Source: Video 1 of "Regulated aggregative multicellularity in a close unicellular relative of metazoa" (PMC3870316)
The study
Capsaspora owczarzaki is a single-celled amoeba, first isolated from a freshwater snail, and one of the closest known unicellular relatives of animals. The authors grow it in axenic culture and describe the stages of its life cycle with microscopy, flow cytometry and RNA sequencing.

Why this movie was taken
It is part of the basic description of the filopodial amoeba stage, the stage seen under initial culture conditions, in which cells bear long thin filopodia. No treatment or genetic change is mentioned. The movie is a single greyscale panel, apparently transmitted light, with no fluorescent marker. According to the caption, the dark and refringent (bright) bodies inside cells are vesicles. The clock at lower right appears to read hours:minutes:seconds and runs from about 1 min 2 s to 14 min 47 s, so about 14 min are shown. The frame interval is not stated, and there is no scale bar. The black side bands are not part of the image.

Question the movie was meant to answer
What do individual cells at this stage look like, and how do their position, shape and surface extensions behave over time?

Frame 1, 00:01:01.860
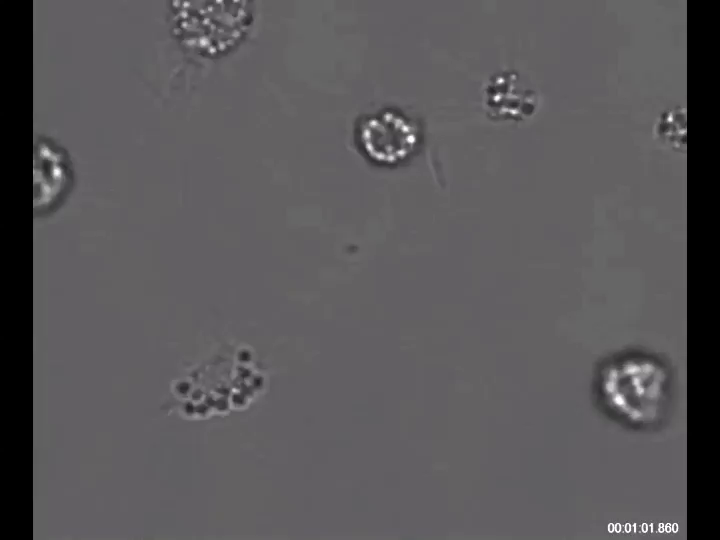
These are filopodial amoebae of Capsaspora, separate single cells at the bottom of the culture. Each is a small cell body packed with vesicles, and at this stage it bears long, thin filopodia. In other Capsaspora cultures a label for filamentous actin marks the filopodia, and they surround the body and hold it up off the surface (PMC6001378); the genome also encodes integrins whose tails can recruit talin, as animal integrins do when they grip (PMC6450878). Filopodia could therefore serve for attachment, probing or movement, and the movie can show which cells travel, change shape or rearrange their extensions over about 14 minutes.

At the start, the cells are in different states. The lower-left cell is irregular and looks spread flat, with its dark vesicles crowded into a crescent around a finely textured, vesicle-poor area. That area could be the nuclear region or thin cytoplasm facing a leading edge; one frame cannot tell. Most others are compact and rounder, and the central cell holds its refringent vesicles in a ring around a clearer middle, perhaps the nucleus. Vesicles may look dark or bright partly because cells sit at different heights. Filopodia are barely resolved: faint threads lie beside the top cell and the spread cell, and a straight filament lies near the central cell without a clear connection to it.

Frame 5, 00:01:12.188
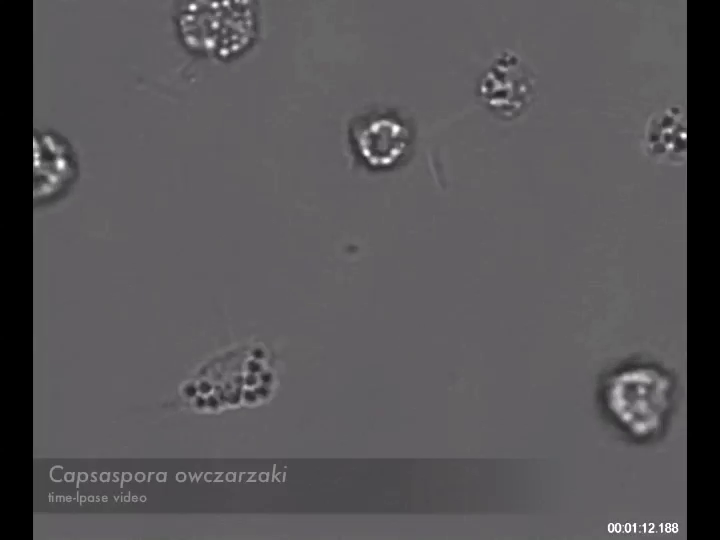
Within about 10 s, the amoebae have shifted in different directions by a fraction of a cell width, while the small speck and the free straight filament stayed put, so neither stage drift nor a uniform current explains it. The spread cell moved mainly sideways, drew into a smoother wedge and packed its vesicles closer. A thin thread lies on the side it moved away from, perhaps a trailing filopodium still holding the surface. Its vesicle-rich end went first, which weakens the leading-edge reading of the clear area. This reshaping suggests active cortical remodelling, probably driven by actin.

The upper-right cell rearranged its vesicles and shows a clear rim; a faint thread running from it toward the central cell has changed angle, as expected of a filopodium that moves with its cell. The compact cells are harder to judge: loosely held cells this small could jiggle or roll by Brownian motion, which would also shuffle their vesicles. Sustained travel would favour crawling.

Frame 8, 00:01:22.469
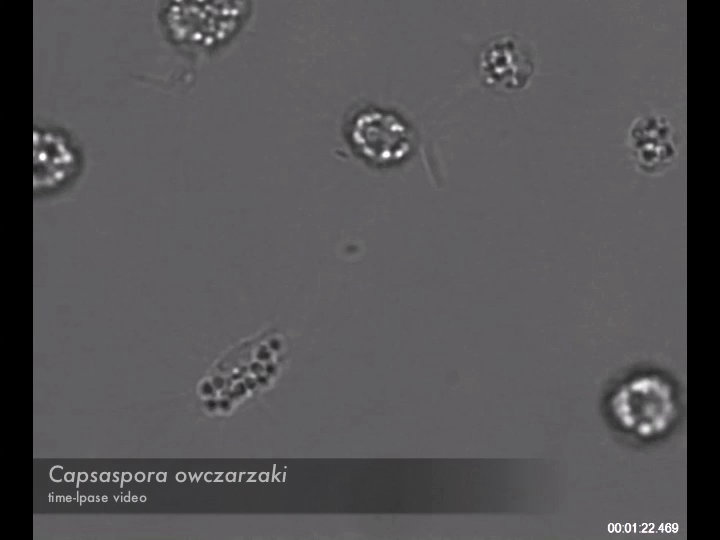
The spread amoeba keeps travelling the same way, away from its trailing thread, while it narrows into an oblong. Its vesicles again lie mostly on the advancing side, and the vesicle-poor area has shrunk to a strip along the opposite flank. Two steps in one direction, with continued reshaping, favour crawling over jiggling, probably through actin-driven contraction and changing adhesion. Fine filopodia now show around several sides of this cell, so they are not confined to a front or rear; some may anchor it while others probe.

The upper-right cell has shifted away from the central cell and become compact, and the right-edge cell has moved inward. The lower-right cell has lost its angular outline and rounded up, perhaps by cortical tension or by turning. The top cell has moved away from a small looped structure but seems still joined to it by a thin strand, possibly a stretched filopodium or retraction fibre. The speck and free filament remain in place.

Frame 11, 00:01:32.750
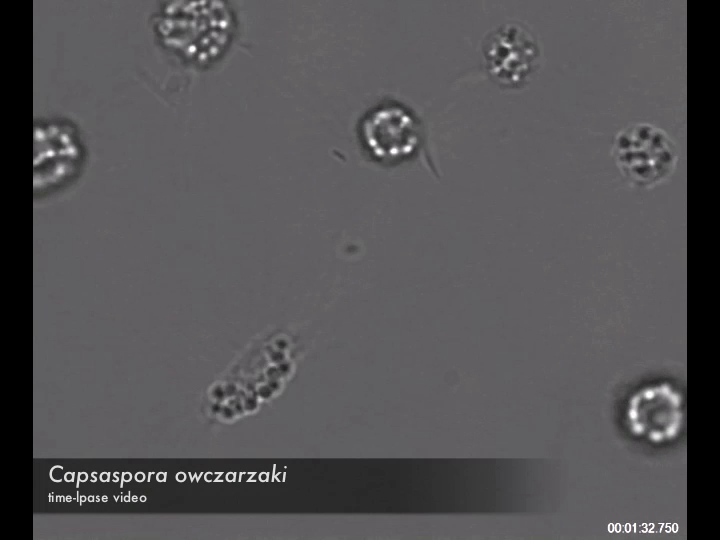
The amoebae keep moving independently. The spread cell takes a third step of about the same length as the first two, again away from its original trailing side but veering slightly, with vesicles still crowded along the advancing flank and the vesicle-poor strip behind. Keeping this polarity through three similar steps strengthens the case for slow, actin-driven crawling. The top cell instead closes part of the gap to the looped structure, so its earlier retreat was not sustained; the structure has shifted too, and tethered jiggling, filopodial pulling or independent movement of both could explain that.

The right-edge cell has moved farther inward and become broader and rounder, its dark vesicles more evenly spaced, as if flattening or turning. The upper-right cell moves on, but the central cell shifts the same way, so the distance between them hardly changes and the thread between them, now bent, may simply have gone slack. The central cell shows fine filopodia fanning from its side. The filament there now looks like a single tapering line reaching the cell margin, so my earlier "free" label is doubtful. The lower-right cell shifts outward; its crisper vesicle ring may partly reflect a height change.

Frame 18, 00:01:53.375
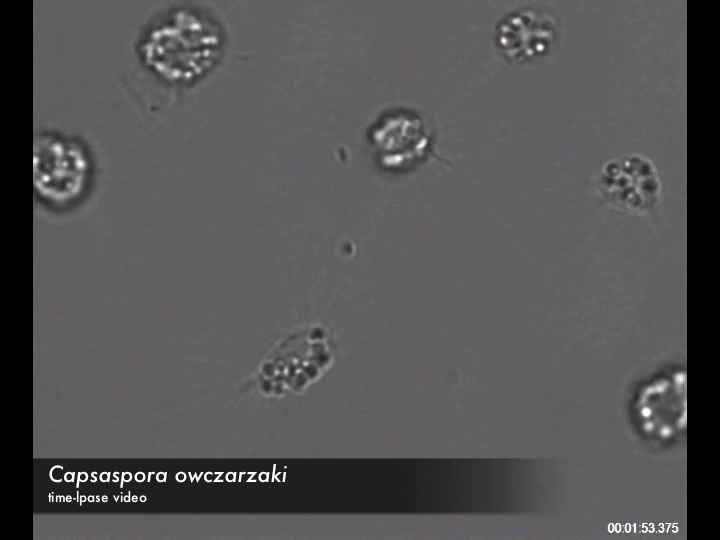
The spread amoeba speeds up, advancing in two similar steps over about 20 s, each nearly twice as long as its earlier ones. Its body shortens and its vesicles stay packed on the advancing flank. Filopodia trail from a small tuft at its rear corner and fan from its other end, as if it moves while holding the surface at several points, probably under actin-driven tension.

The top cell moves the same way as the looped structure beside it, first drawing out a blunt point on that side, then rounding up. The structure shifts about as far as the cell, so the gap does not close and it cannot be a fixed anchor that the cell is hauling on; a shared tether or two separate movements would both fit. The right-edge cell travels farther inward, with short filopodia bristling from its margin, while the upper-right cell moves farther from the central one.

The central cell barely travels, but its vesicle ring becomes a lopsided cluster, while its tapering filament, still meeting the margin, swings sideways. This supports a real attachment; the whole cell may be turning, although internal rearrangement is also possible.

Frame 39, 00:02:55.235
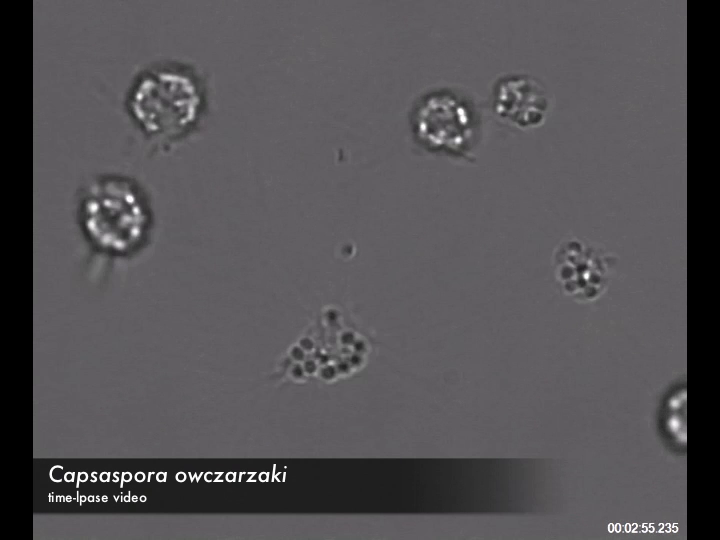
The amoebae travel on separate paths while the speck and the small rod between them stay put. Sustained movement favours active crawling, but the underlying actin cannot be seen here. The left-edge cell moves steadily inward with two stout projections that swing from its side to underneath as it goes. Their ends travel with the cell, so they are not fixed anchors; they are perhaps bundled filopodia on a turning body, or a stiff object stuck to it and blurred by lying out of focus.

The upper-right cell reverses its earlier retreat and closes on the central cell, which also shifts toward it, leaving a narrow gap. Filopodial pulling could do this, but so could independent crawling. The central filament moves with its cell, confirming attachment.

The spread cell's advance was not continuous: for about 50 s it mostly reshapes into a long bar, then shifts away from its rear tuft as a triangle, one vesicle at its apex. The top cell's looped structure again moves in the same direction as its cell, so the two are probably linked or carried together.

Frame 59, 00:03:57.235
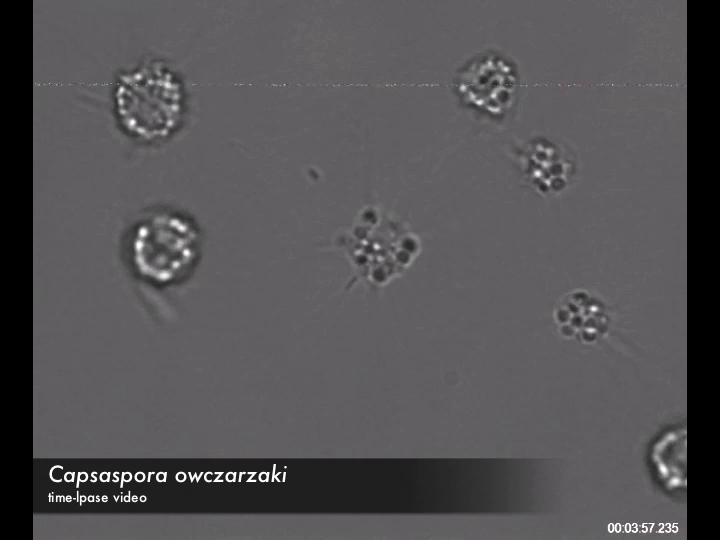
The spread amoeba shows the strongest crawling so far, advancing more than a cell width away from its rear tuft until its margin reaches the small speck. It repeatedly remodels as it goes: the triangle draws into a compact body with a long trailing filopodium, then opens into an irregular star with filopodia around most of its edge. The vesicles disperse too, so their earlier one-sided packing is not a lasting polarity. Cycles of gripping, contraction and release would explain this, probably powered by actin and myosin.

The upper-right and central cells come almost into contact, then part within about 20 s, so their approach led to no lasting adhesion. The central cell's filament bends and is no longer visible by the end, perhaps retracted or out of focus. The left-edge cell keeps moving inward while its two stout projections swing to its advancing side, which supports a turning body rather than dragged tethers. The right-edge cell also travels nearly a cell width. The rod shifts and tilts late, so it is not a reliably fixed landmark.

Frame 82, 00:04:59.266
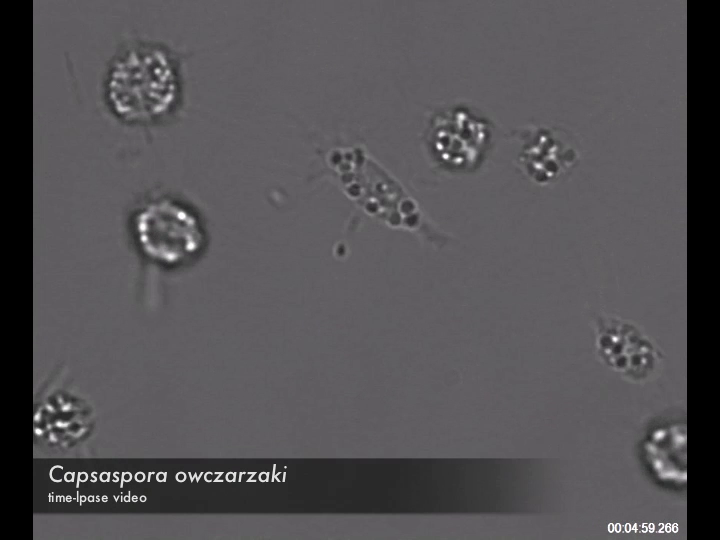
The spread amoeba first gathers into a compact oval, then over about 40 s draws out into a thin spindle, with vesicles along one flank and at both ends, a vesicle-poor sheet on the other side and a trailing process at one tip. As its body moves off, a thin process lengthens between it and the speck, which hardly moves. The cell has probably gripped the speck with a filopodium, so protrusion against held points could be stretching it.

The two neighbours that had parted are bridged by a fine thread while one moves off, swings around the other and returns to its side. This suggests a filopodial tether, so my claim of no lasting adhesion was too firm, though independent crawling could give the same path.

The lower of the right-hand cells moves outward and flattens into an oblong with a clear rim. The cell with stout projections advances, then slips back as they swing, so its inward travel is not sustained. Another filopodial cell enters at the left.

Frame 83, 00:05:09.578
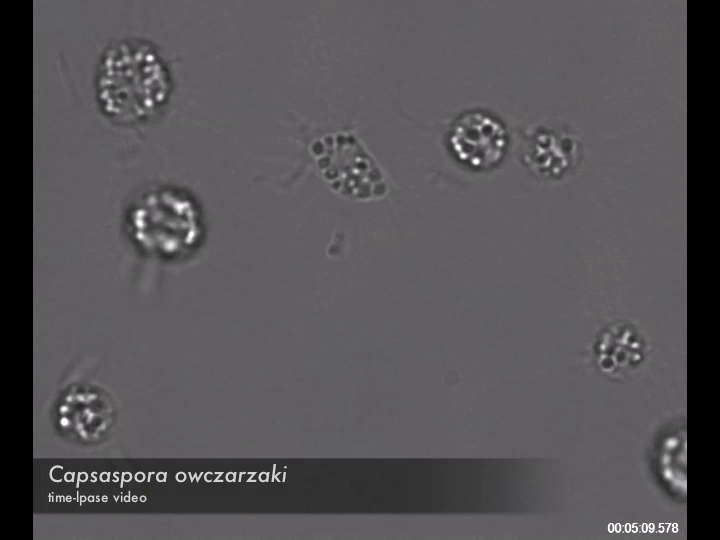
The spread amoeba ends its stretched phase by pulling in its rear: within about 10 s the spindle shortens into a broad oblong, with the trailing tip drawn up much farther than the leading end advances. This fits release of a rear grip followed by recoil or contraction, probably actomyosin-driven. Its vesicles spread around the margin as the body widens. Fine filopodia fan from the leading end, including a bent, apparently branched thread, so it may be anchoring ahead while letting go behind.

The process to the speck is now a short stub on the speck's side, with no visible link to the cell. The tether may have detached or left focus; the speck itself has blurred and shifted slightly.

The two neighbours both move the same way, and the follower rounds up and narrows the gap. The lower right-hand cell also rounds up and loses most of its clear rim, so its flattening was brief. The newcomer at the left moves fully into view, while the cell with stout projections shifts only slightly, keeping them beneath it.

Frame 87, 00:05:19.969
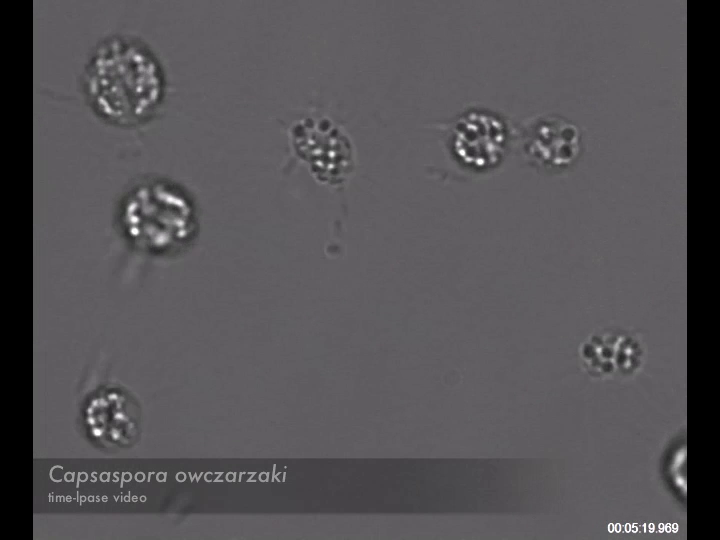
The spread amoeba continues its retraction and carries its whole body forward: the rear is drawn in again, and within about 10 s the broad oblong shrinks to a small oval with its vesicles packed throughout. The leading end advances about as far as in the previous step, and the rear again moves farther than the front, so the cell shortens and travels at once. This is consistent with actomyosin tension pulling toward a front grip. The fan of filopodia ahead has mostly shortened or left focus.

A fine, beaded thread again runs from the cell's rear to the nearly stationary speck, so the tether probably left focus rather than detaching, as I had suggested it might. It does not stop the cell from advancing.

The newcomer at the left moves inward by nearly half a cell width with slender processes trailing. The lower right-hand cell lengthens again, its vesicles parting into two clusters; this reversal suggests flattening or turning, and one frame gives no evidence of division. Of the two neighbours, the smaller rounds up and swings slightly around the other, still close beside it.

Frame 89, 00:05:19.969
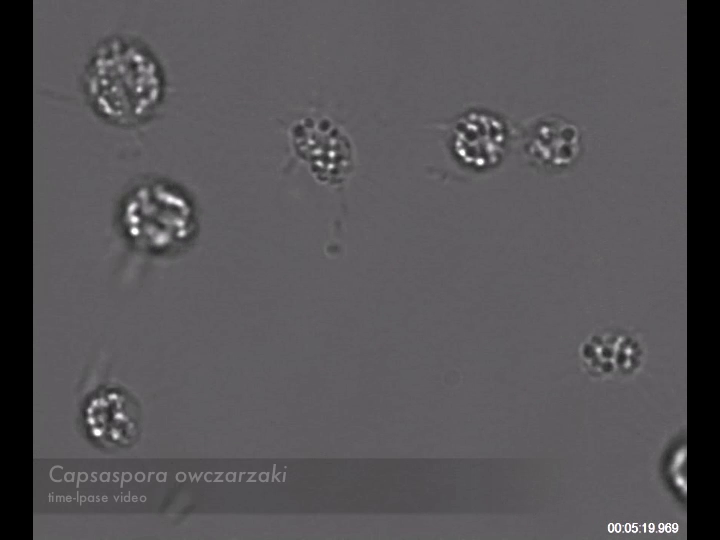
The amoebae show no new behaviour here, because the clock still reads 00:05:19.969 and each cell keeps the same outline, vesicle arrangement and visible filopodia. This is the same recorded moment held on screen, so the stillness does not mean that the cells have paused crawling or stopped remodelling their surfaces.

For the same reason, the beaded thread between the spread amoeba's rear and the speck is not confirmed a second time, and the two vesicle clusters in the lower right-hand cell are not shown to persist. Whether that tether holds, stretches or lets go as the cell advances, and whether the clusters merge again, remains open until the clock moves on.

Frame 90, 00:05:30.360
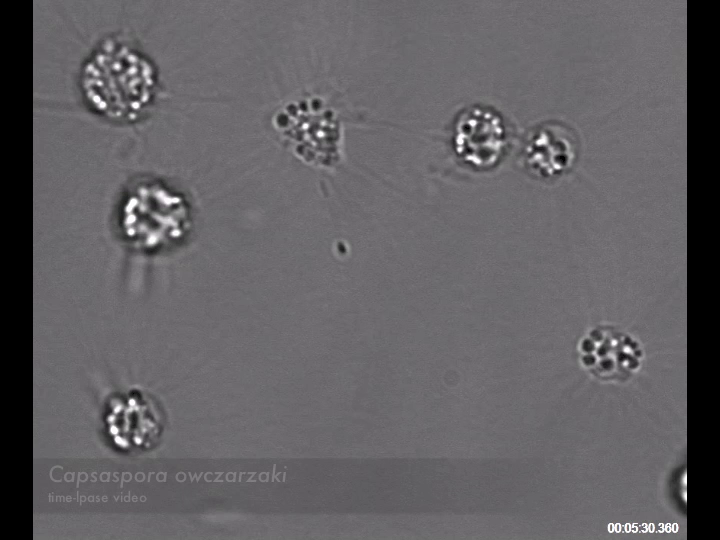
The amoebae prove to be ringed by filopodia, many longer than the cell body and radiating in most directions. They appear around almost every cell at once, while the speck sharpens and the whole background brightens, so a change of focus and illumination probably revealed them rather than a synchronized burst of growth. The fan ahead of the spread amoeba, which I thought might have shortened, had therefore probably just left focus.

The spread amoeba advances again, by about a quarter of its length, and opens from an oval into a broad wedge, its vesicles fanning out along the leading side. Re-spreading right after contraction fits a cycle of gripping and pulling. Only a short stub now points back toward the speck, so the tether's fate is still unclear. A long thread stretches toward the neighbouring pair, its owner uncertain.

The newcomer moves inward by about a third of a cell width. The stout projections now read as a pale bar between dark edges with fainter lines beside it; that could be several parallel processes or one stiff body seen out of focus. The lower right-hand cell broadens and its two vesicle clusters are less separate, further weakening any case for division.

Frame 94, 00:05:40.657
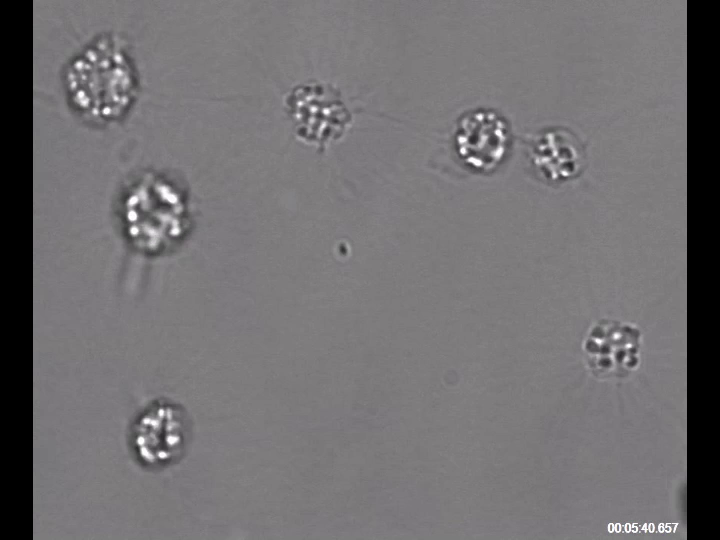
The spread amoeba contracts again after its brief opening: over about 10 s it pulls its wedge into a compact, lobed body and advances roughly a quarter of a cell width, farther from the speck. Its vesicles lose the fanned arrangement and crowd together, as expected if they are passively redistributed when the cell shortens. The cell had travelled about as far while opening, so its advance continues through both shapes rather than belonging to contraction alone; gripping ahead while actomyosin pulls remains a likely mechanism. A stub remains at its rear, but no link to the speck is visible.

The newcomer travels inward by about two-fifths of a cell width and rounds up, its trailing processes now scarcely visible. Fine filopodia look fainter around most cells as overall contrast falls, so general retraction cannot be inferred. The top cell moves away while the looped structure below it stays nearly still, so the two do not consistently travel together, as I had suggested. The cell with stout projections hardly travels, and the lower right-hand cell becomes squarer with its vesicles still in one body, again giving no sign of division.

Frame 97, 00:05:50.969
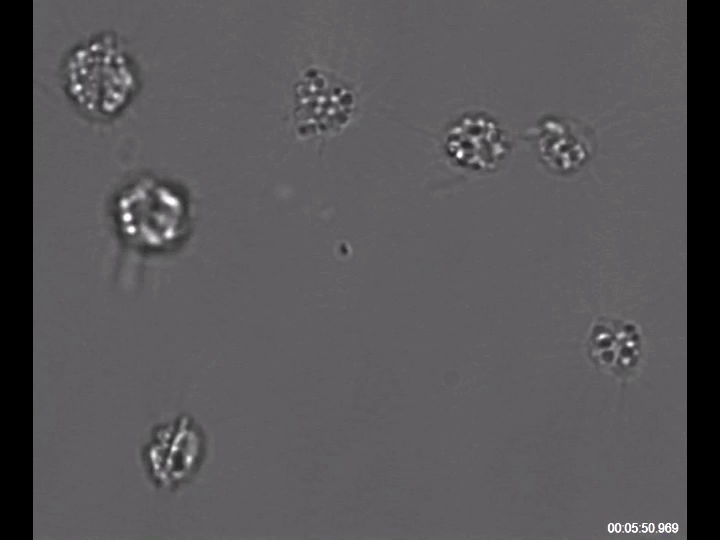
The spread amoeba enters another opening phase: over about 10 s its compact, lobed body becomes an irregular wedge and its vesicles separate, while the cell shifts only a small fraction of its width. This step is shorter than the last two, one an opening and one a contraction, so how far the cell travels is not simply set by which phase it is in. Probably the state of its grips matters as well as actin-driven protrusion and actomyosin tension. The rear stub persists, still without a visible link to the speck. The long thread toward the neighbouring pair also persists, so it is a lasting extension, though its owner remains unclear.

The two neighbours draw slightly apart, but a short process on the smaller one still points across the gap, perhaps a filopodium that keeps contact or has just let go.

The newcomer moves on by about a third of a cell width and becomes narrower, with a lengthwise streak between its vesicles. Turning, folding or a change in height could each produce that, so it is not evidence of division. The cell with stout projections barely travels although its vesicles rearrange into a ring, so internal movement or turning occurs without crawling.

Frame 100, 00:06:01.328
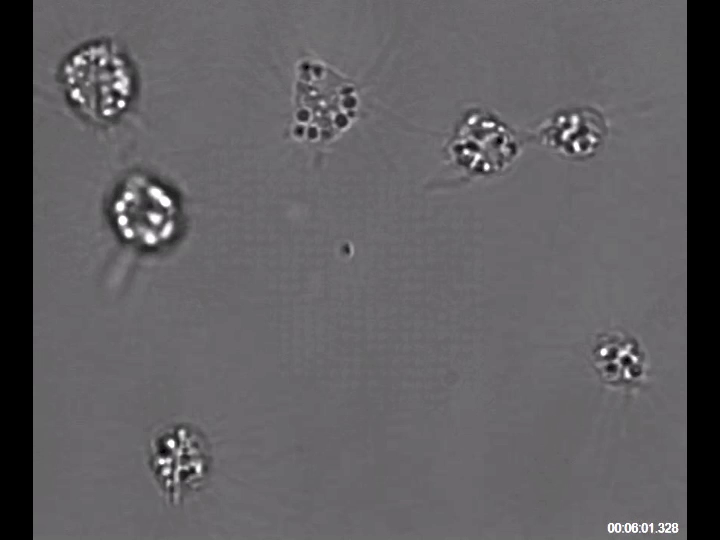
The spread amoeba continues its opening phase: within about 10 s it flattens into a broad D-shaped sheet while its centre hardly moves. Its vesicles part into marginal groups, leaving a finely textured centre, and filopodia fan from several sides. Anchored filopodia pulling outward, or actin-driven spreading, could stretch the body this way. The long thread toward the neighbouring pair now looks continuous with this cell's nearest corner, so it is probably the owner.

The two neighbours both shift away from the spread amoeba, and a thread now clearly bridges their gap, meeting a pointed corner on the nearer cell. This supports a filopodial link under tension, although no fusion or adhesion is shown.

The newcomer rounds up, and its lengthwise streak continues beyond the body as a straight process, suggesting an overlying filopodium or bundle rather than a cleft. The stout projections swing while their cell shifts slightly, consistent with turning. The lower right-hand cell contracts and moves outward, its vesicles crowding together.

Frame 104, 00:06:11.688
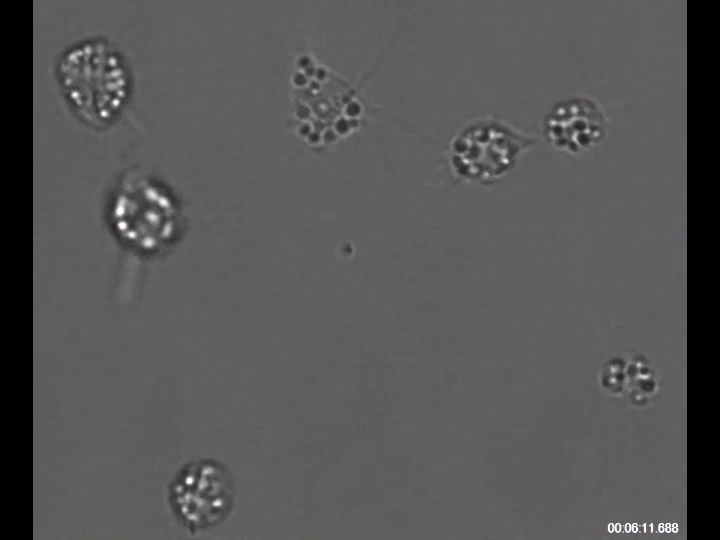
The spread amoeba holds its thin, spread state for a second interval instead of contracting. Its centre stays put while one end draws out into a narrow point, its vesicles clustering there and along the far margin around a textured, vesicle-poor middle. Filopodia leaving its corners suggest that it is held in tension between several grips, probably with actin-driven spreading. Other filopodia have faded along with overall contrast, so their loss is not retraction.

The nearer of the two neighbours now tapers into a pointed process toward its partner, as expected of a body pulled by a filopodial tether, though contact at the tip is no longer clear.

The lowest cell travels over half a cell width and rounds up; its straight streak and process vanish from view, arguing against a division cleft. The lower right-hand cell moves outward by somewhat over a quarter of its width and its vesicles again form two clusters, a reversible pattern that still does not show division. The stout projections swing again while their cell barely travels, fitting turning or pivoting.

